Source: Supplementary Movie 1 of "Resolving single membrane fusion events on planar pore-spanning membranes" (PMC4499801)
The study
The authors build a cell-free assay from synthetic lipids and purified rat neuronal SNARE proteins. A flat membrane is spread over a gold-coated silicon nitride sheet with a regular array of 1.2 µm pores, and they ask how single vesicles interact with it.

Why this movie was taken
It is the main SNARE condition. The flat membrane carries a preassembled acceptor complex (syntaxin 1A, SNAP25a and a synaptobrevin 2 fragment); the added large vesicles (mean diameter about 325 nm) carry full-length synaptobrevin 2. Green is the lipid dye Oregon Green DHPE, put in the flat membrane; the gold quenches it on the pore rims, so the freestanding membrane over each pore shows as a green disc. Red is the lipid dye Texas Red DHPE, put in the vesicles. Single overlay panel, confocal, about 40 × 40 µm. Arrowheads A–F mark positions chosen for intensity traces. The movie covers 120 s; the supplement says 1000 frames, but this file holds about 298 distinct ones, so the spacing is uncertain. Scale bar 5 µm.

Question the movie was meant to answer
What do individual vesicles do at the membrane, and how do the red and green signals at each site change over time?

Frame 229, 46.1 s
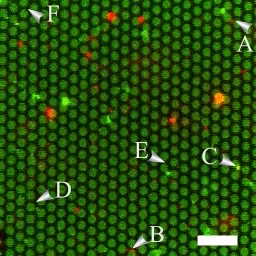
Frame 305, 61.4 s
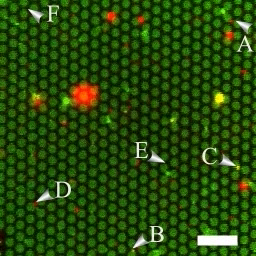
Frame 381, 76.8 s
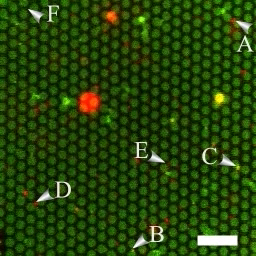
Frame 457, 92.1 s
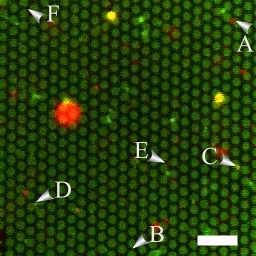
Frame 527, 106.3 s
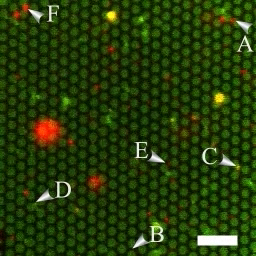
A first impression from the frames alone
Oregon Green stays very bright on vesicles still loaded with Texas Red, although a little Texas Red seems to dim it in nearby pores. Frames: the large vesicle fills with Oregon Green by about 49 s and the left-hand top vesicle by about 81 s, and both stay far brighter than any pore while Texas Red remains at the display ceiling. The notes explain the dips in neighbouring pores by energy transfer to a small amount of arriving Texas Red. By the same logic, donor on a Texas Red-rich body should be strongly quenched. Possible resolutions (inference): the dyes are partly separated by leaflet or by region, the stacked membrane of a large body outweighs the quenching, or the dips have another cause. The contrast may help distinguish hemifusion from a narrow neck.

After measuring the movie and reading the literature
Why fused vesicles glow both red and green
When a red-dyed vesicle merges with the green flat membrane, red first jumps and green then brightens, most clearly in the larger vesicles, which fits known energy transfer and dye exchange; the lasting yellow look is exaggerated by clipped display channels, and how much green stays quenched was not measured.

What cannot be settled comes first. Lifetime, acceptor bleaching and raw channels are needed to say how strongly green dye is quenched on a yellow vesicle, and this file has none. The available substitute, green gain against remaining red in 11 events, shows no relation.

What is seen: both named bodies turn bright green, from about 50 to above 240, while surrounding pores stay below about 150. "Still loaded with red" is not shown by the cores, because both colours sit near the display limit there. Unclipped edges show red jumping, then returning to about its docked level. Corrected for green light in the red channel, these two keep roughly 0.6-0.95 of their red; the other nine events keep 0.35 or less. One 488 nm laser excites both dyes, so energy transfer inflates red.

Does green entering a red-rich vesicle get quenched first? At the edges red rises before green in 10 of 10 measurable events, six of them clearly resolved. Red spikes in 10 of 11 and green dips by at least 7% in 8 of 11. Against this, core traces give that order at only 11 of 29 sites, and red and green move together after the peak in 4 of 11 events. The reading therefore holds for the larger, slower events, not for all.

Nearby pores dim more than random places and times do at 20 of 26 sites, and 12 also redden. Around C the dip spreads outward and weakens. Some sites share one event, and where pores do not redden, loss of green dye into the vesicle may contribute. The blocked-SNARE control has no green steps against 29 sites here.

The likely account (about 80%, for the larger events) is ordinary: transfer while dyes mix, then exchange, then a raised body away from gold with some red left inside. Leaflet location, enclosed membrane and neck versus hemifusion are untested. The two red-retaining bodies gain less green per starting red than six others, but more than three.

The source paper, the nearest known work, already reports the dip, spike, red inner leaflet and gold effect in text and Figs 3-5, counts 38-44% of fusing vesicles as staying hemifused in Fig. 6, and plots a dual-dye trace in Supplementary Fig. 6. The group's later review prefers a quickly opening and closing pore. What remains is descriptive: the two large bodies and the outward spread of the dips. The apparent contradiction is mostly explained, so interest is low.

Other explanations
1. Geometry only (area, distance from gold): explains the bright end state. Against: red rises while green dips. Sole cause ~7%; contributor ~90%.
2. OG drained from pores into the body causes the pore dips: inflow must occur, and at 8 of the 20 dipping sites no red rise beyond null was seen, so drainage may contribute there. Against: around C dips reach 30-45 px with red rising. Main cause ~15%.
3. TR self-dequenching, vesicle flattening or focal change makes the red spike: no acceptor-only data, so untested; contributor ~30%. Does not explain the edge green dip in 8 of 11.
4. Narrow neck or flickering pore rather than hemifusion: roughly even; no content marker. The group's later review favours quick opening and closing of the pore.
5. Clipping artefact: applies to the loading claim (2 of 2 bodies clipped), not to OG arrival, which edges show.
6. Multilamellar oversized bodies: fits 2 of 11 retaining red; lamellarity untested. Contributor ~40%.

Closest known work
Nearest: PMC4499801 (source, opened): same dip, spike, dual-dye state, leaflet and gold explanation. Left over: only the radial spread of pore dips and the two large bodies' traces, both descriptive.
PMC8071798 (passages read): same group, same OG/TR drop and spike; content-release data lead them to prefer quick pore opening and closing over stable hemifusion. Residual quenching on the body is not treated in the passages read.
PMC7033240 (passages read): time-resolved donor fluorescence shows FRET on GUV-LUV lipid mixing with ATTO dyes and peptides, the kind of check proposed here.
PMC5374201 (passages read): SNARE hemifusion between GUVs arrested by myricetin; different design.
Others appeared only as search listings.

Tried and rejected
Core intensities for residual TR: clipped. OG gain against residual red: rho 0.24, p 0.48; against size: rho -0.37, p 0.26, so no FRET efficiency. Core timing over 29 sites: red peak first in 11, tie 9, later 9, which does not support the order. Post-peak correlation as a general signature: positive in 4 of 11. Integrated dye totals: contaminated by arriving vesicles. Single crosstalk value: pore R/G is 0.40 here and 0.26 in the control, so residual red is given as a range; a lower factor would raise it. My first draft quoted only four low-residual bodies; all nine are now given. Outer rings of the upper left event are contaminated by a neighbour. No exact duplicate frames; times assume 120 s.

